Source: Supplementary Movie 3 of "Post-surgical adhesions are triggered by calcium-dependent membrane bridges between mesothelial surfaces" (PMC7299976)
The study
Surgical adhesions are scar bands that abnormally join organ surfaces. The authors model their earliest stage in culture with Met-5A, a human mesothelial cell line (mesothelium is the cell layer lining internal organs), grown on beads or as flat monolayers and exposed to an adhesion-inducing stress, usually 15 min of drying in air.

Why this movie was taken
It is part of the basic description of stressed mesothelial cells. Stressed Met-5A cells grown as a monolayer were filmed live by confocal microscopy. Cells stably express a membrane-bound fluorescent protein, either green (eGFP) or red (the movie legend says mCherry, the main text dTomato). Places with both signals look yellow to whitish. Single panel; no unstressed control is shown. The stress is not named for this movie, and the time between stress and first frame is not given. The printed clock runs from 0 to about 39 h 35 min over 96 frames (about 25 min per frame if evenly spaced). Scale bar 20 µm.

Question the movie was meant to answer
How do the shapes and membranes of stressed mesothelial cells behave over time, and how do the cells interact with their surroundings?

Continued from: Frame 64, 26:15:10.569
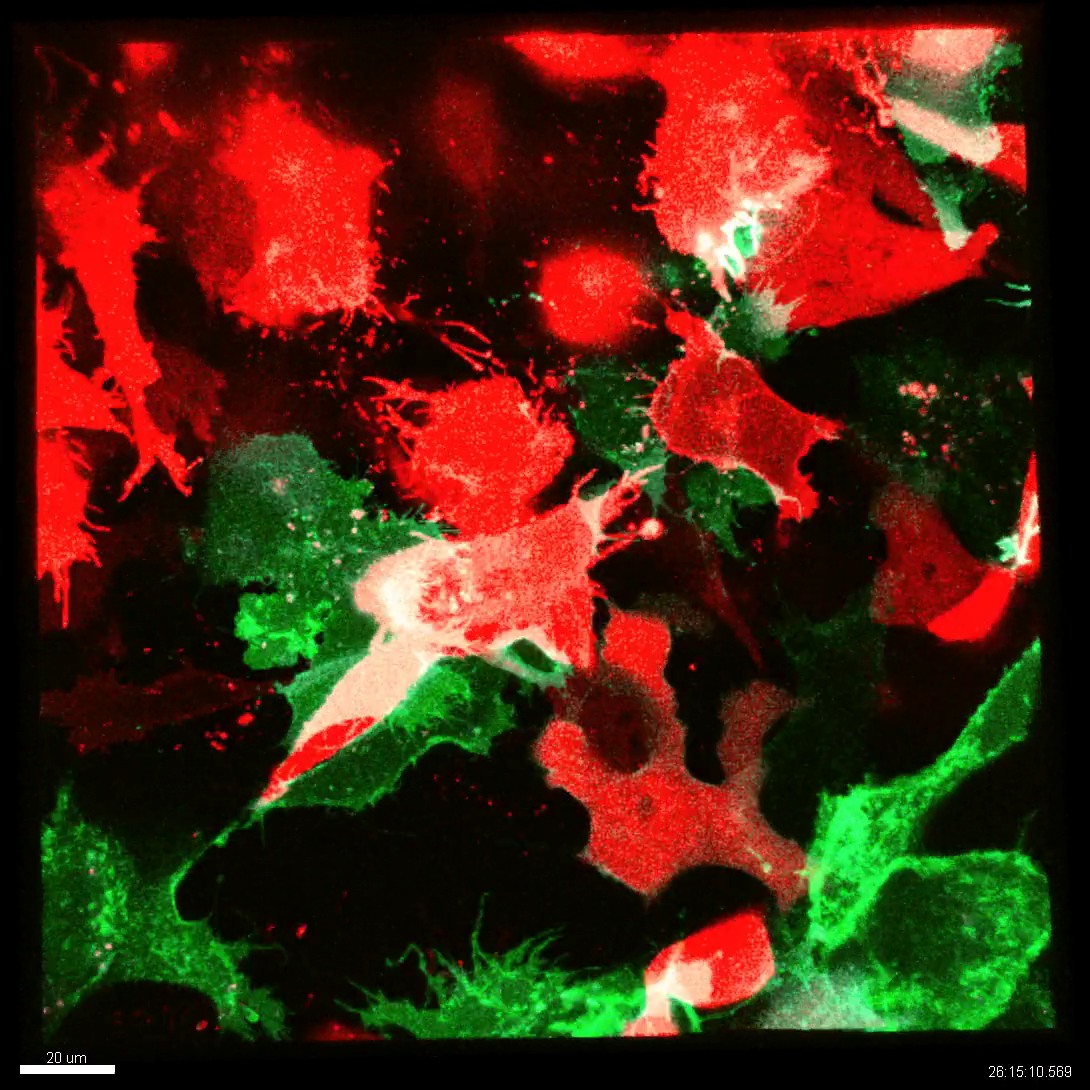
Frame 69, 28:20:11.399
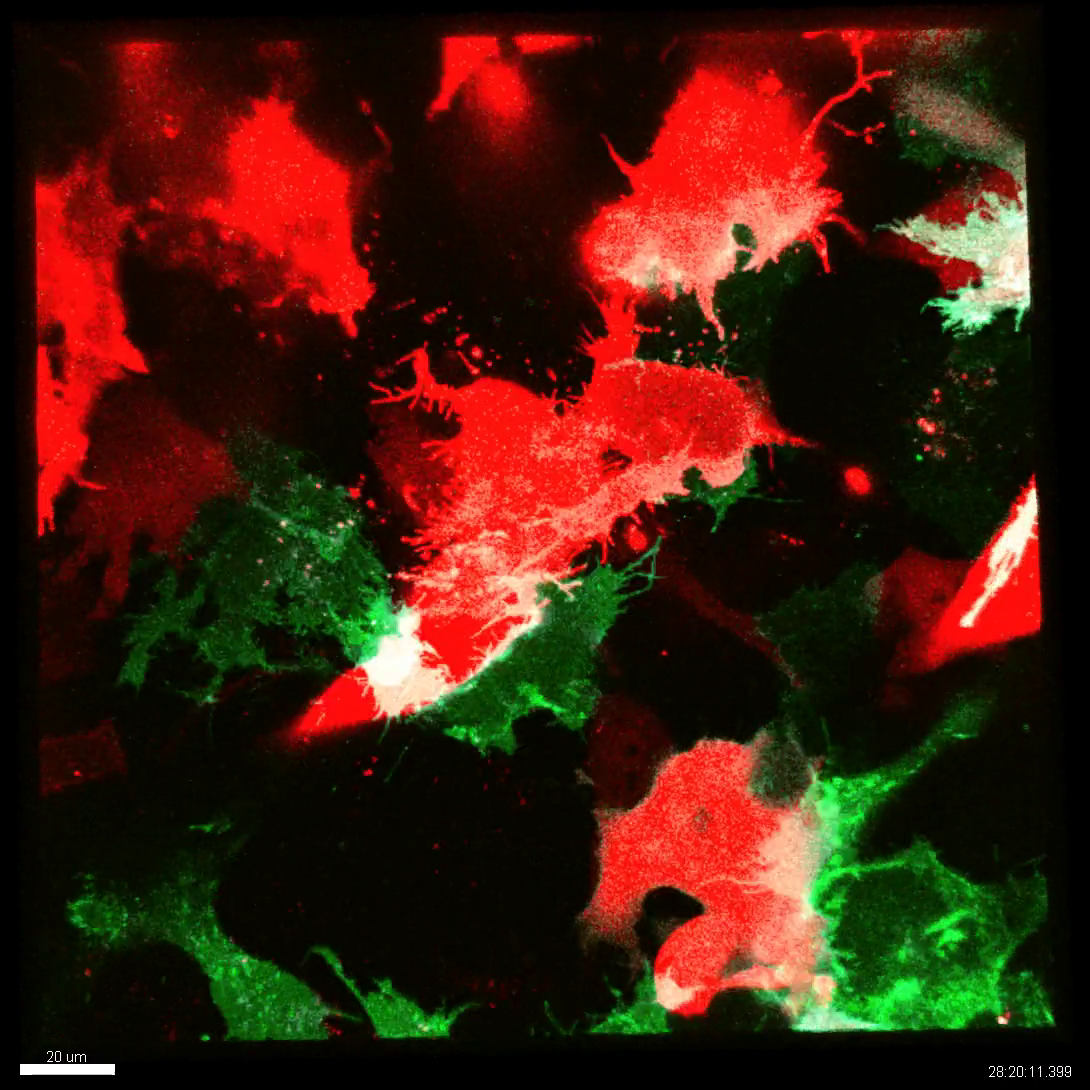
The mesothelial cells are concentrating into contact clusters. The angular, smooth and spiky mCherry/dTomato cells draw together into a continuous-looking band about 100 µm long by 28:20. Because they share a label, tight packing cannot be told from fusion here. The mixed cover over the smooth cell's lower process recedes from 27:05. A neighbouring eGFP fringe then crosses that process at 27:55 and condenses into a bright patch, again reversible overlap. The thin eGFP link breaks, and its lower partner seems to shrink back. Part of that retreat may be apparent, because eGFP signal falls by about a third across the field between 27:30 and 28:20, as if focus were drifting.

Below, the dual-signal lobed cell withdraws its upper arm, meets an mCherry/dTomato-only cell by 27:30 and overlaps the eGFP border along about 40 µm, perhaps exchanging one adhesion for another. Its thin margins are eGFP-rich and its thick body mCherry/dTomato-rich, as expected if eGFP marks its membrane and the other label fills it.

Near the top, the bright loops spread into diffuse mixed signal while a dim eGFP sheet expands, so the cell loss suggested at 26:15 is less secure, though this may be another cell.

A dim eGFP cell keeps its cluster of mCherry/dTomato-rich spots throughout; in lysosomes eGFP is degraded while red fluorescent protein accumulates (PMC9385206), so uptake is plausible but unproven.

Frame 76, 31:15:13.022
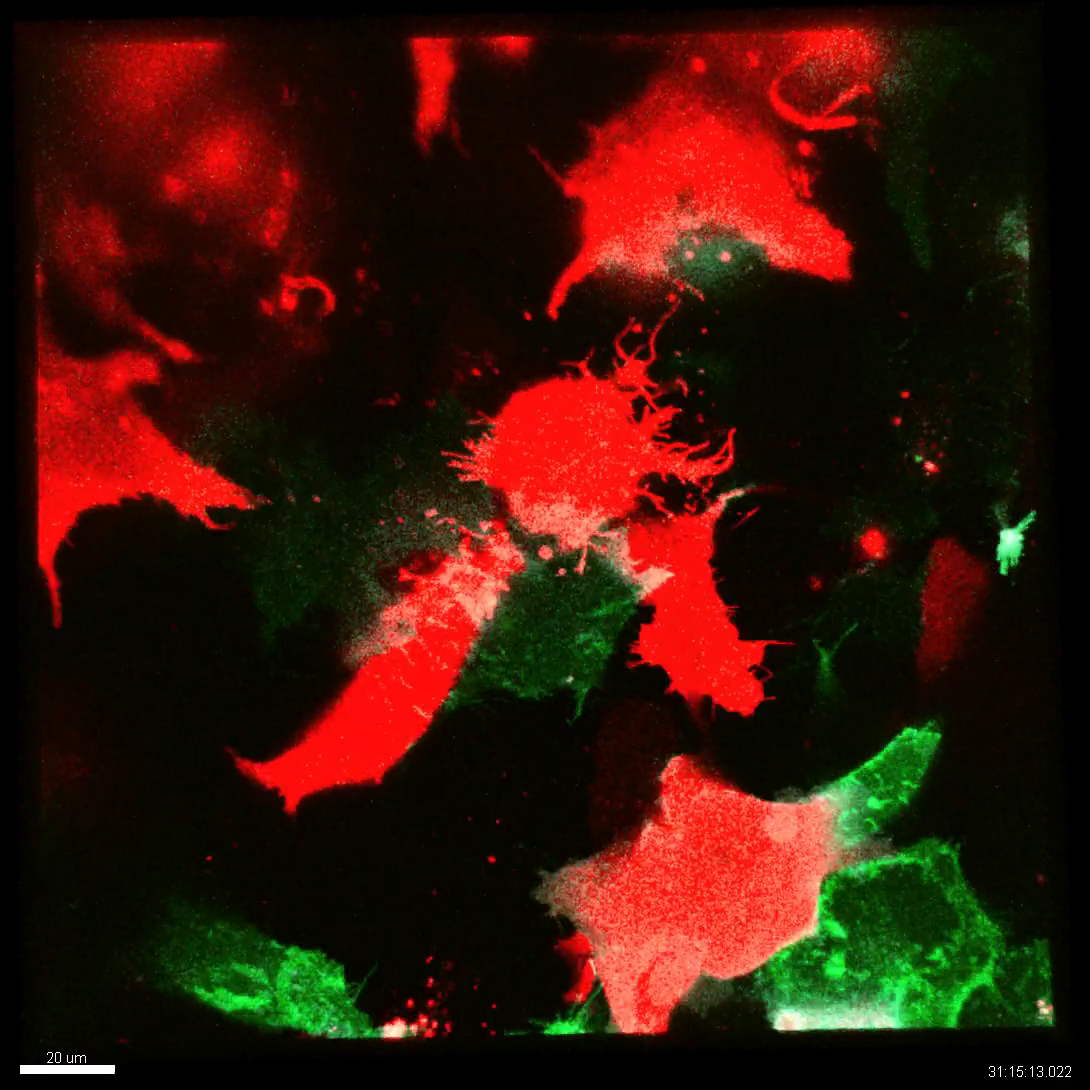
The packed mesothelial cells separate again, so the mCherry/dTomato band I described at 28:20 was tight packing, at least mostly, rather than fusion. The angular cell starts peeling from the spiky one by 28:45, re-contacts it, sends a process over the central eGFP cell at 30:25, then pulls away. A thread and small round bodies remain near that contact, probably torn adhesive membrane. The spiky cell rounds up but keeps its projections, while the smooth cell drives its tip about 25-30 µm away by 30:00, then partly retracts and broadens.

Below, the dual-signal lobed cell throws a forked arm about 30 µm upward by 29:10, withdraws it by 30:00 and spreads back onto the eGFP border. Its eGFP speckle fills the body and the arm and again follows the outline, away from bright eGFP neighbours. It is about three times stronger than the eGFP-channel signal of equally bright mCherry/dTomato-only areas, so neither overlap nor uniform bleed-through explains it well. An inherited double label, membrane transfer or an unseen fusion remain possible.

By 29:35 the eGFP signal of the whole field has about halved since 27:30, and the upper cells blur. The spot-bearing eGFP cell fades with them, so its fading most simply reflects lost focus and says nothing about its cargo.

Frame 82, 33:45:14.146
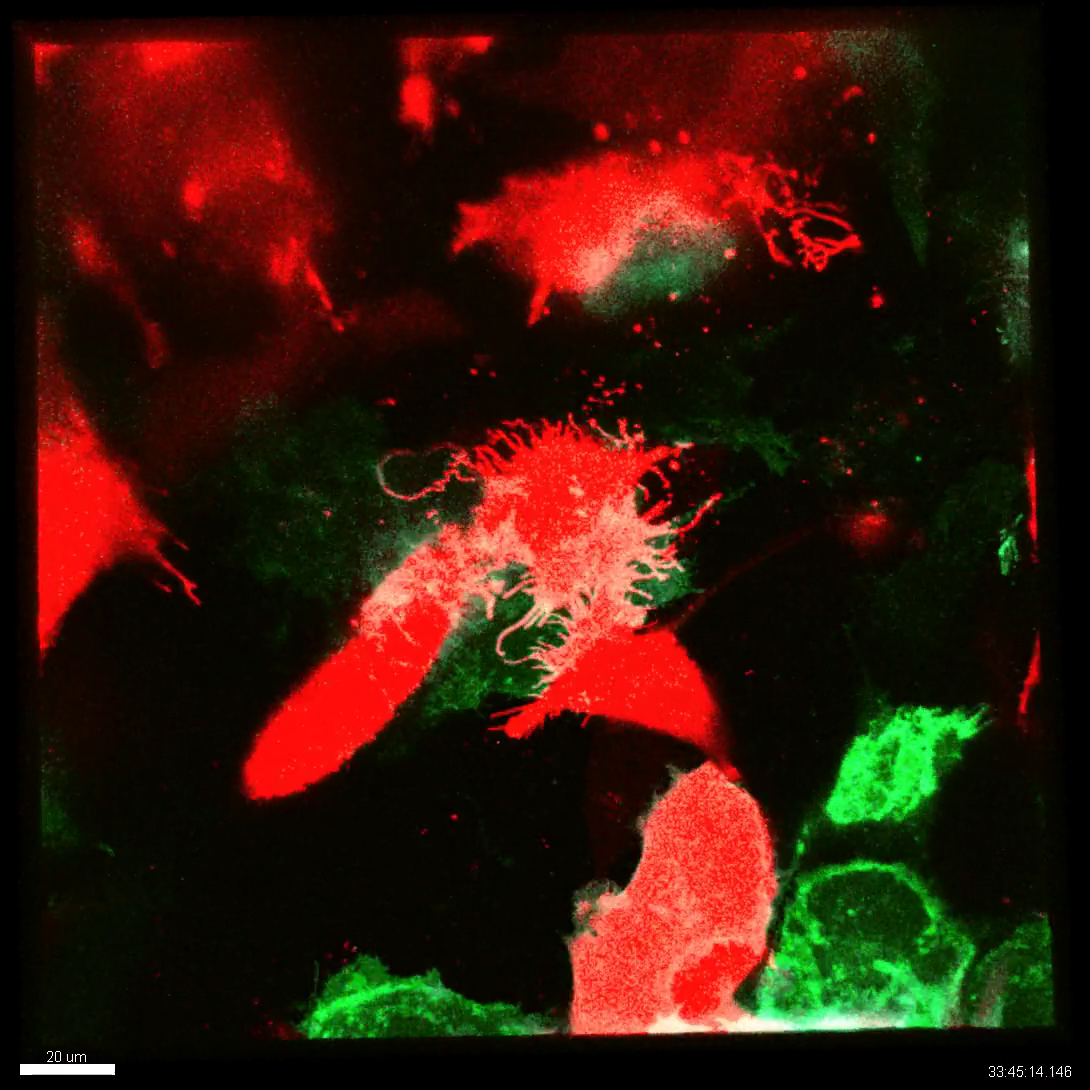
The mesothelial cells reassemble the central contact, so the separation I reported at 31:15 was only a pause. The angular mCherry/dTomato cell throws a fringed fan about 20 µm across the central eGFP cell by 32:30, then withdraws most of it by 33:20. The spiky cell replaces it, sending curling processes and then its body over the same neighbour until it meets the angular cell at 33:45. Exploratory projections probably adhere first and the body follows; mixed signal largely tracks this overlap.

Below, the dual-signal lobed cell parts from the upper eGFP cell by 32:55 and rounds into a kidney shape, taking its eGFP speckle and rim with it. A sharp mCherry/dTomato-only patch at its base is probably the neighbour at the field edge showing at a gap or lying over it, rather than a part of this cell lacking eGFP. That leaves a single cell carrying both labels as the simplest reading, its history unknown.

The upper mCherry/dTomato cell narrows, leaving looped fibres at its retreating flank, while a blurred eGFP-containing body about 35 µm across gathers against its lower side. A rounding neighbour pressed over or under it is likely, though the upper cells are out of focus.

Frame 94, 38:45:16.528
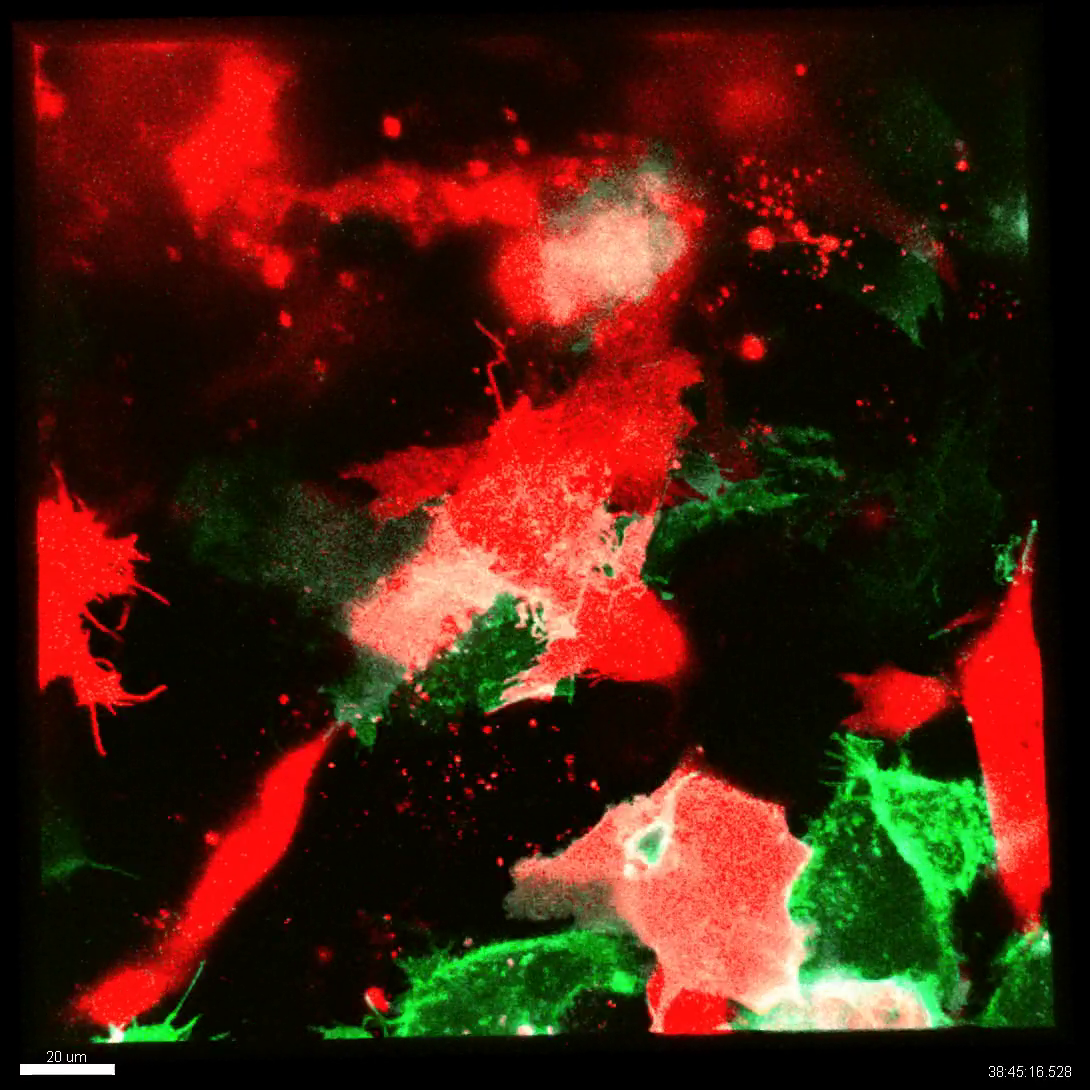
The mesothelial cells let one member leave the central cluster while tightening contacts elsewhere. The smooth mCherry/dTomato cell drives its outer tip about 30 µm away by 35:25, briefly touching an incoming eGFP cell, then narrows near the cluster by 36:15 and separates by 37:55. Dozens of small round bodies mark the break, probably torn adhesive membrane. Some same-label membrane stays behind; a second, overlapping cell or a torn piece are both possible.

Near the top, the eGFP-containing body enlarges against the upper mCherry/dTomato cell into a rounded, mixed dome about 35 µm across by 35:25 and then keeps that size, unlike the brief overlaps before it. Stable piling of one cell on another, or engulfment, could explain this; the blur cannot separate them. Abandoned looped fibres nearby become beads; tension can make such retraction fibres swell into beads (PMC9950420). A dim mCherry/dTomato sheet advances toward the spiky cell, which loses its fringe and flattens, making their boundary hard to see by 38:45.

Below, the dual-signal cell spreads sideways behind a thin, eGFP-rich margin. An oval area of weaker eGFP within it, probably over the nucleus, resembles that in the eGFP-only neighbours and fits one cell. An eGFP-lined opening about 10 µm across appears at its flank by 38:20.

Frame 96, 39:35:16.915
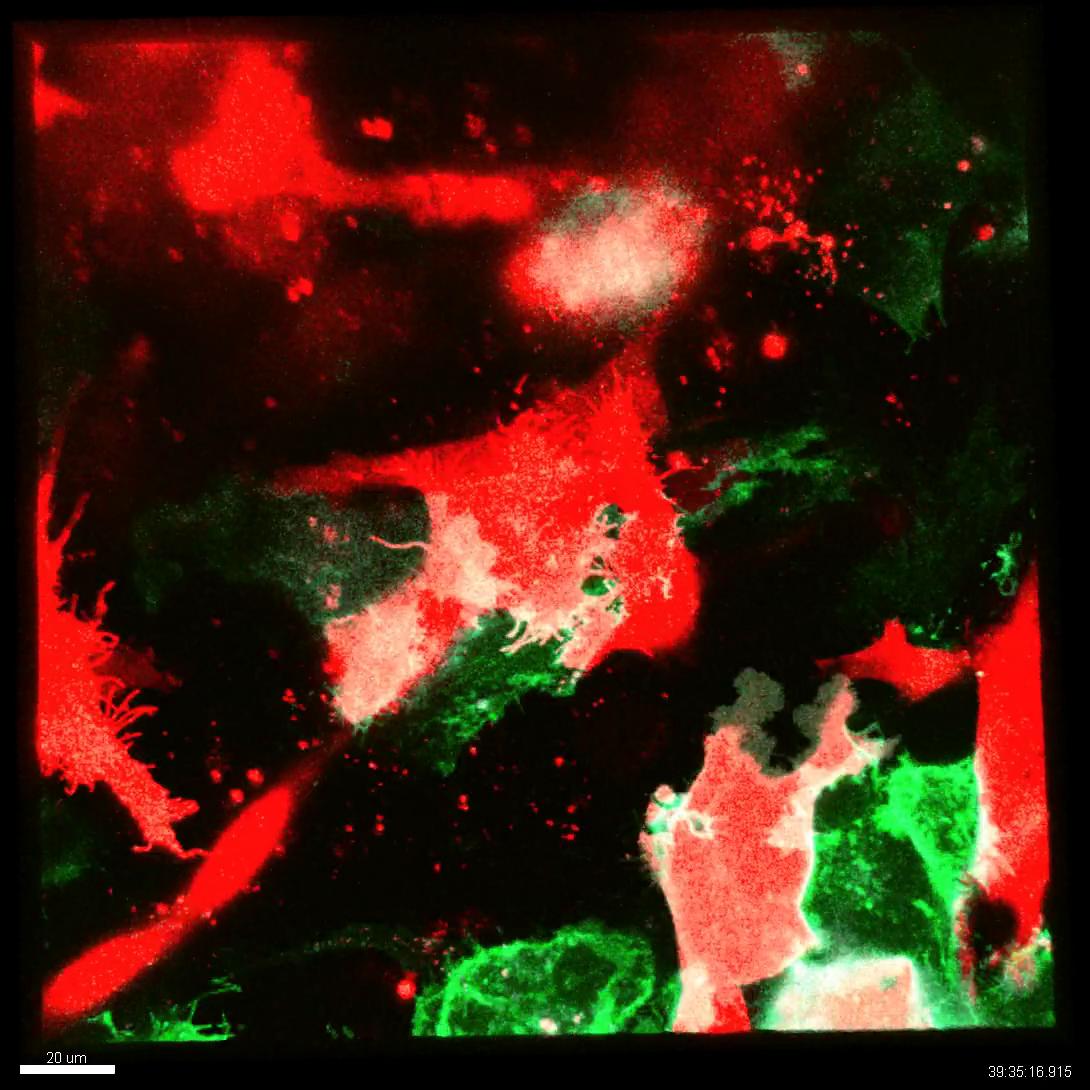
The mesothelial cells are still remaking contacts when the movie ends, with no sheet rebuilt. The dual-signal cell withdraws its side arm and sends two lobes upward. Its opening collapses into curled loops at the shrinking flank. A faint, scalloped eGFP-containing margin leads the new lobes by about 10-15 µm. This margin turns with the cell, as a thin lamella of a single cell would: membrane eGFP stays visible where the sheet is thin, while mCherry/dTomato, which fills the body, fades with thickness. A separate eGFP cell turning in step is less likely. Where the double label came from remains open.

Near the top, the mixed dome keeps its size against the upper mCherry/dTomato cell, so not every contact is brief. At the field edge, a fringed mCherry/dTomato cell extends about 30 µm, nearly meeting the smooth cell. The smooth cell's faint tail still reaches the central cluster, making the separation I reported at 37:55 less certain.

The central overlap persists, with mCherry/dTomato-only patches arguing against general mixing. Over nearly 40 hours, contacts proved repeatable but mostly reversible; without controls, stress remains an unproven cause.

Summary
Met-5A cells stand in for mesothelium, normally a thin, junction-linked sheet. Here the cells never settle into one during nearly 40 h. Throughout, they extend fringed arms and sheets, overlap neighbours, then retract, probably through actin-driven protrusion, adhesion and contraction. At 0:00, flat cells coexist with a fibre-anchored round cell, strands and debris. By 2:55, mCherry/dTomato cells have spread over about 100 µm. By 10:00, that overlapping mass has separated into crawling cells, leaving membrane-labelled fragments and, on one cell, a streak of a neighbour's eGFP membrane that is gone by 10:50. Central cells build a broad eGFP–mCherry/dTomato overlap by 15:25; it shrinks and shifts, and the polygonal eGFP cell shows a sharp border at 18:45 before being overlapped again by 20:50. Bridges of 40–50 µm form by 22:05 and mostly thin or withdraw. A packed band at 28:20 separates by 31:15, then partly reassembles by 33:45. A mixed dome forms near the top by 35:25 and lasts to the end. At 39:35, other contacts are still changing. Much mixed signal follows overlap, but some belongs to single cells: a large upper cell is speckled from 1:15, and a lobed cell carries its own eGFP rim from about 21:15 to the end.

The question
The movie answers this partly. Cell shapes are highly dynamic: cells polarise, spread, round up and fringe themselves with projections within one or a few frames. Their membranes overlap, bridge and shed fragments (0:00–10:00, 22:05–26:15, 37:55). Cells interact repeatedly but mostly reversibly with neighbours (15:25–20:50, 28:20–33:45), and fronts recolonise debris-covered ground (10:00–12:05). mCherry/dTomato-only patches within overlaps argue against general membrane mixing. The movie cannot show that stress causes this behaviour, because there is no unstressed control and the stress and its timing are unstated. Focus shifts in the first 25 min and again between 27:30 and 29:35, so fine structures and dim eGFP cells lost then need not have retracted or died. Substrate, junctions and actin are unlabelled, and a flattened view cannot separate overlap from uptake or fusion.

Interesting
1. The lobed cell shows an eGFP rim and an mCherry/dTomato-filled body within one outline (about 21:15–39:35), and thin eGFP-rich lamellae lead it. That one cell carries both labels is likely, with moderate-to-high confidence; whether by double expression, membrane transfer or an earlier fusion is open. Test with z-stacks, single-label bleed-through controls, and distinct nuclear labels followed from plating.

2. Retreating cells leave strands and round bodies; looped fibres bead by 38:45. Leaving is well supported. Migrasomes form as swellings on retraction fibres, stabilised by tetraspanin-4 (PMC9950420), but migrasome-like release here, rather than tearing or damage, is a guess. Debris could give later cells adhesive footholds. Test with tetraspanin-4 and integrin imaging, viability dyes, and seeding of cells on debris-bearing versus cleaned substrate.

3. An eGFP streak 20–30 µm long stays on an mCherry/dTomato cell after its owner withdraws (9:10–10:25), and mixed or mCherry/dTomato-rich spots travel with or stay in single cells (10:00–13:45, around 28:20). Trogocytosis, a fast, contact-dependent transfer of short-lived membrane pieces (PMC7956485), is plausible, with moderate-to-low confidence; surface attachment or saturation could mimic it. Test with lysosome markers, surface quenching and endocytosis inhibitors, alongside unstressed cells.

